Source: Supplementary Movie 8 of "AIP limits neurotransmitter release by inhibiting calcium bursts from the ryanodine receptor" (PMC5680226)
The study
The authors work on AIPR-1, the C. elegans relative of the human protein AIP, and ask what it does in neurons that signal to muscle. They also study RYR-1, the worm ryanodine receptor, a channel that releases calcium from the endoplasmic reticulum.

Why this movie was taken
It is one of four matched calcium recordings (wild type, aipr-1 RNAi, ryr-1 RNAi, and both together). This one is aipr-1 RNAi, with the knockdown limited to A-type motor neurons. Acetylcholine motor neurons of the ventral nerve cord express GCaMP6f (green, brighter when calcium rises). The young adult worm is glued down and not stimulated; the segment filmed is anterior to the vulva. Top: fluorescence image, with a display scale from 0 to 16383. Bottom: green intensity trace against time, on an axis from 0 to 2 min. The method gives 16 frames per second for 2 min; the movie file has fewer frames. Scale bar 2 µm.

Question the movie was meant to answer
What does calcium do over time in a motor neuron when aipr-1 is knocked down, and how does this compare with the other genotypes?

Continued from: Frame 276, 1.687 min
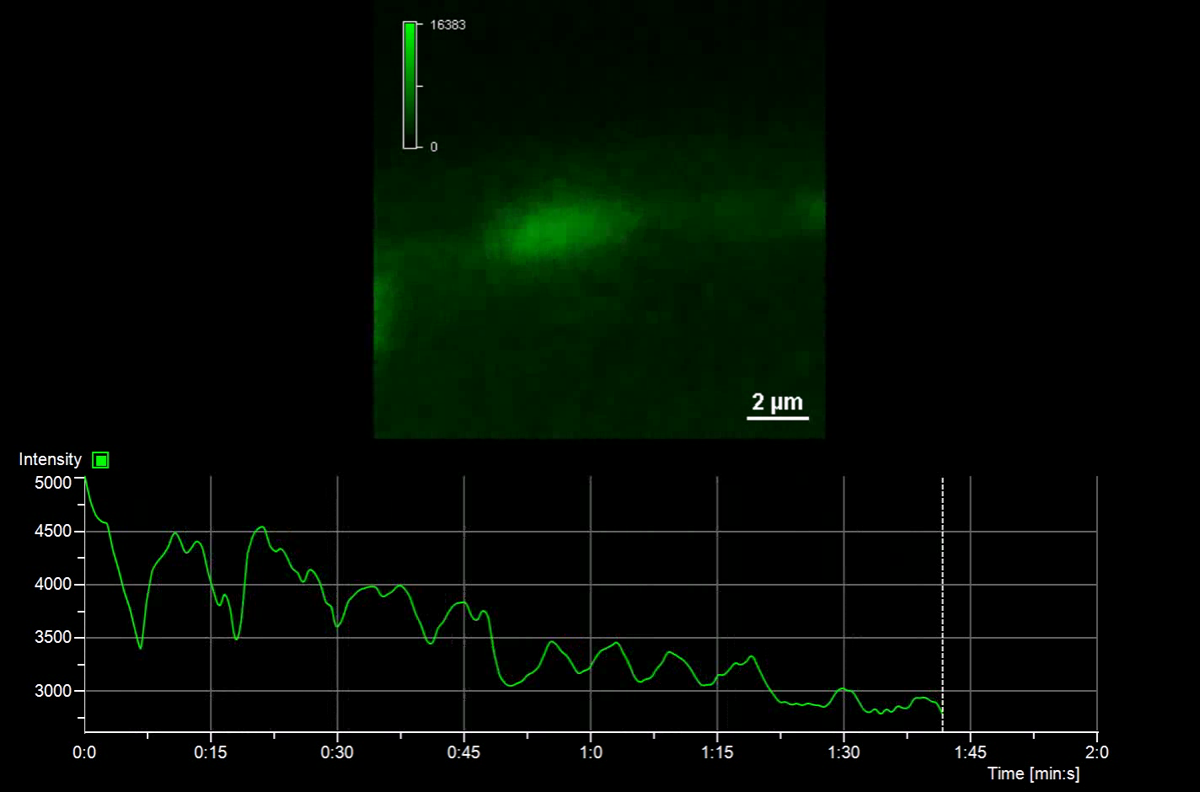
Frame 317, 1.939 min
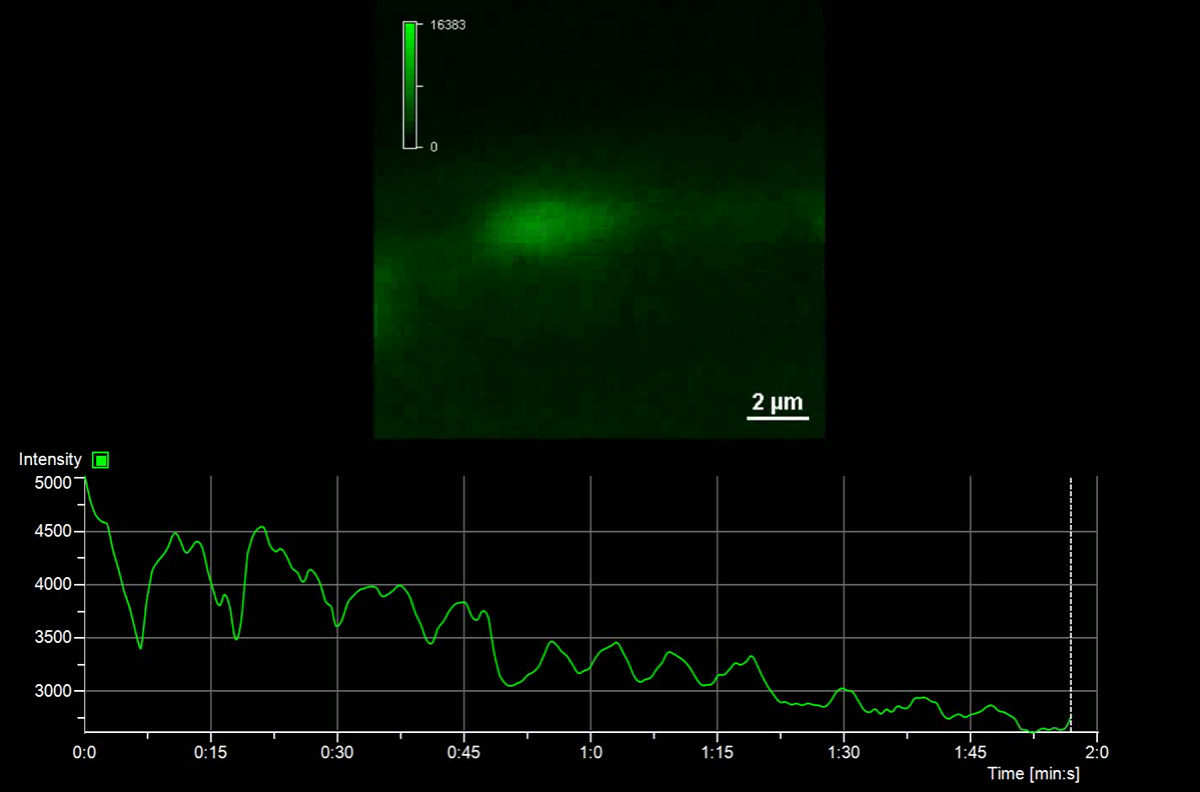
The neuron's calcium probably stays low, while cord movement continues to shape the trace. GCaMP6f signal rises from about 2740 to 2870 at 108 s as the cord brings the cell behind back into view; most of this small bump is diffuse light around the neuron, whose own core does not brighten. It falls to about 2620 by 112 s as both cells slide back roughly 2 µm, then holds for some 4 s before turning up as the cord partly reverses.

The neighbour ahead is clearly in view at this minimum, so it probably contributes little to the trace. The central cell dims by about a tenth during the fall and brightens slightly before the trace recovers, so part of the fall is its own: a small calcium change or a focal shift could explain it.

The trace floor has now stepped down from about 3050 near 50 s to 2620, and the cell's own low points have sunk with it. Bleaching or slowly waning calcium entry could explain the drift. No late, sustained RYR-1-driven rise is evident; AIPR-1's effect still needs the matched recordings.

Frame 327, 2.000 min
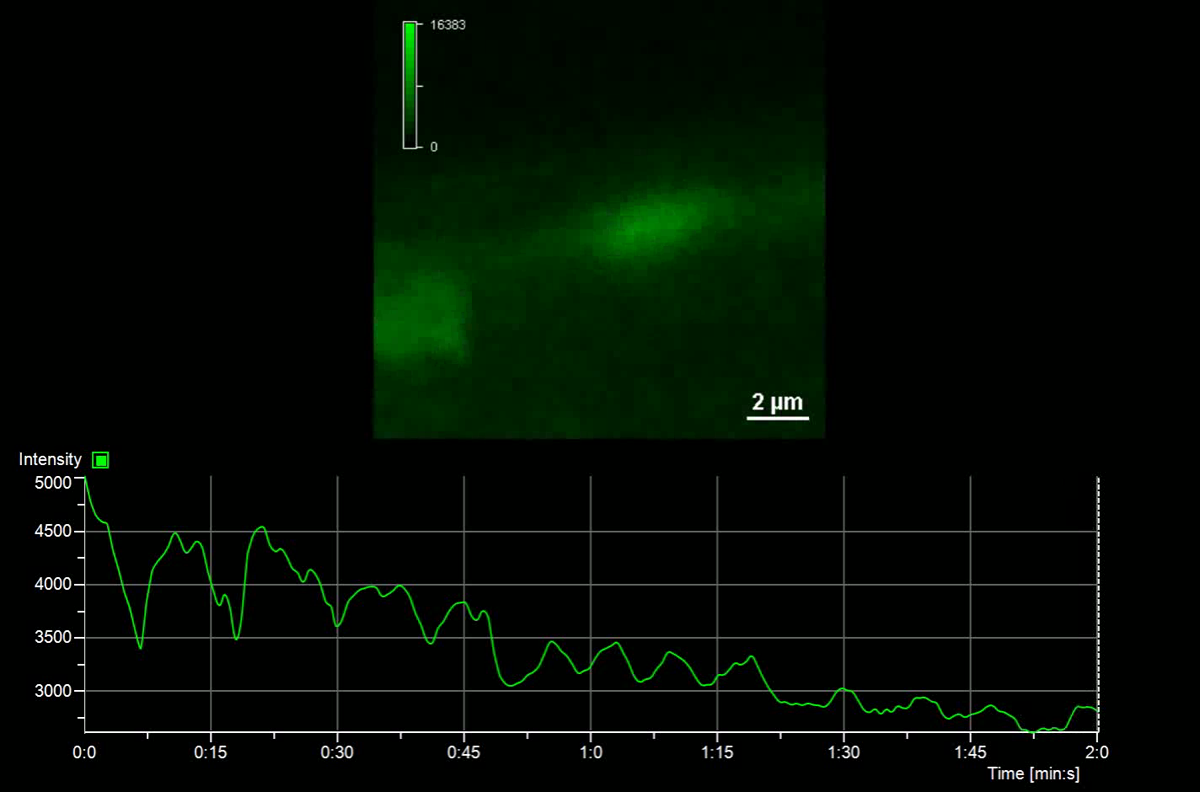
The cord makes its longest recent slide, about 3.5 µm in under 4 s, while the neuron's calcium probably stays low. Body-wall muscle outside this segment probably pulls it. The central cell and the one behind move together, quickly at first, then more gradually. The trace rises to about 2850 in the first seconds, then flattens near 2820. The first rise is mostly diffuse light around the neuron, whose own core does not brighten. During the plateau the cell behind reaches the edge of the measured area and adds a little, while slight dimming of the central cell offsets it. A calcium rise in the central cell is therefore unlikely, though a focal shift could hide a small one.

Across the recording, this aipr-1 RNAi neuron shows large early fluctuations that give way to smaller ones on a falling baseline. They may include voltage-gated entry and RYR-1 release, but movement, focus and bleaching obscure their size. Only the wild-type, ryr-1 and double-knockdown recordings can show whether AIPR-1 loss increases calcium activity, and whether RYR-1 is needed for it.

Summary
Ventral-cord acetylcholine motor neurons convert circuit input into calcium entry and acetylcholine release onto body-wall muscle. RYR-1 can add calcium from the endoplasmic reticulum, and pumps clear it. In this aipr-1 RNAi worm, one cell body, probably an A-type neuron, starts very bright (0.000 min). Its GCaMP6f trace falls from about 5000 to 3400 by 0.11 min, rises to 4480 at 0.18 min, returns to 3480 at 0.30 min, and peaks again at 4540 at 0.35 min. Weaker rises reach about 3980 at 0.6 min and 3840 at 0.75 min. After a drop to 3050 by 0.84 min, only ripples of a few hundred units remain, then bumps near 3020, 2940 and 2870 at 1.5, 1.65 and 1.8 min. The minimum is about 2620 near 1.87 min.

The trace behaves as the average of a wide area around the neuron. The early swings are mostly the cell's own brightness and plausibly contain slow calcium rises. Smaller rises of the cell itself follow near 0.9, 1.0, 1.1 and 1.25 min. The bumps after 1.45 min are mostly diffuse light that shifts as the cord slides, probably pulled by body-wall muscle. Focus and bleaching may affect the whole trace.

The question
Partly. With aipr-1 knocked down, the neuron shows repeated GCaMP6f fluctuations without stimulation. They are largest in the first 50 s, then shrink on a falling baseline. The initial fall and the rises at 0.18 and 0.35 min are the largest; the rise at 0.5 to 0.55 min is the best separated from sliding, because it continues while the cord is nearly still. The 0.307 min frame catches the start of the second large rise, but the cord moves at that moment. The flat stretch before 1.454 min and the small bumps at 1.644 and 2.000 min show weak later activity.

The matched recordings give one neuron each. The wild-type trace has five clear rises (near 6, 17, 27, 66 and 92 s), the largest about 1400 units; ryr-1 RNAi has one clear rise (53 s, about 700 units) and the double knockdown one (31 s, about 1200 units). The aipr-1 neuron is thus active more often than the two ryr-1 knockdown neurons, as expected if RYR-1 supports these rises. It is not plainly more active than wild type: its rises are no larger, though it starts brightest. Without replicates or matched expression and focus, this set cannot show that AIPR-1 loss increases calcium activity or that RYR-1 is required.

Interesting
First, the cell's own brightness cycles every 11 to 12 s for about 45 s, then about every 7 s until 75 s, and its falls tend to come as the cord slides. In other work A-type neurons freed from premotor input cycled near 50 s in glued worms [PMC5780044], so this faster rhythm may come from the circuit, or movement alone could modulate the signal. Confidence is low. Test: co-express a calcium-insensitive red protein, then paralyse the muscle.

Second, swings shrink from about 1000 to 150 units, whereas trace troughs fall by about a quarter and the cell's own low points by roughly 40%. Bleaching alone explains this poorly, so declining input or store depletion is possible. The other three traces also sink by more than a quarter, so a falling baseline is not specific to aipr-1. Confidence is moderate for the mismatch, low for its cause. Test: ratiometric imaging with varied illumination and ER calcium sensors.

Third, two neighbours change too. The one behind brightened during several of this neuron's dips (near 5, 17 and 29 s), even when it was no further into view. The one ahead, at the display ceiling at 0.307 min, was dim at 1.454 min. Opposing motor classes or focal tilt could explain the first; fading activity, focus or bleaching the second. Confidence is low. Test: volumetric imaging with A- and B-type markers.

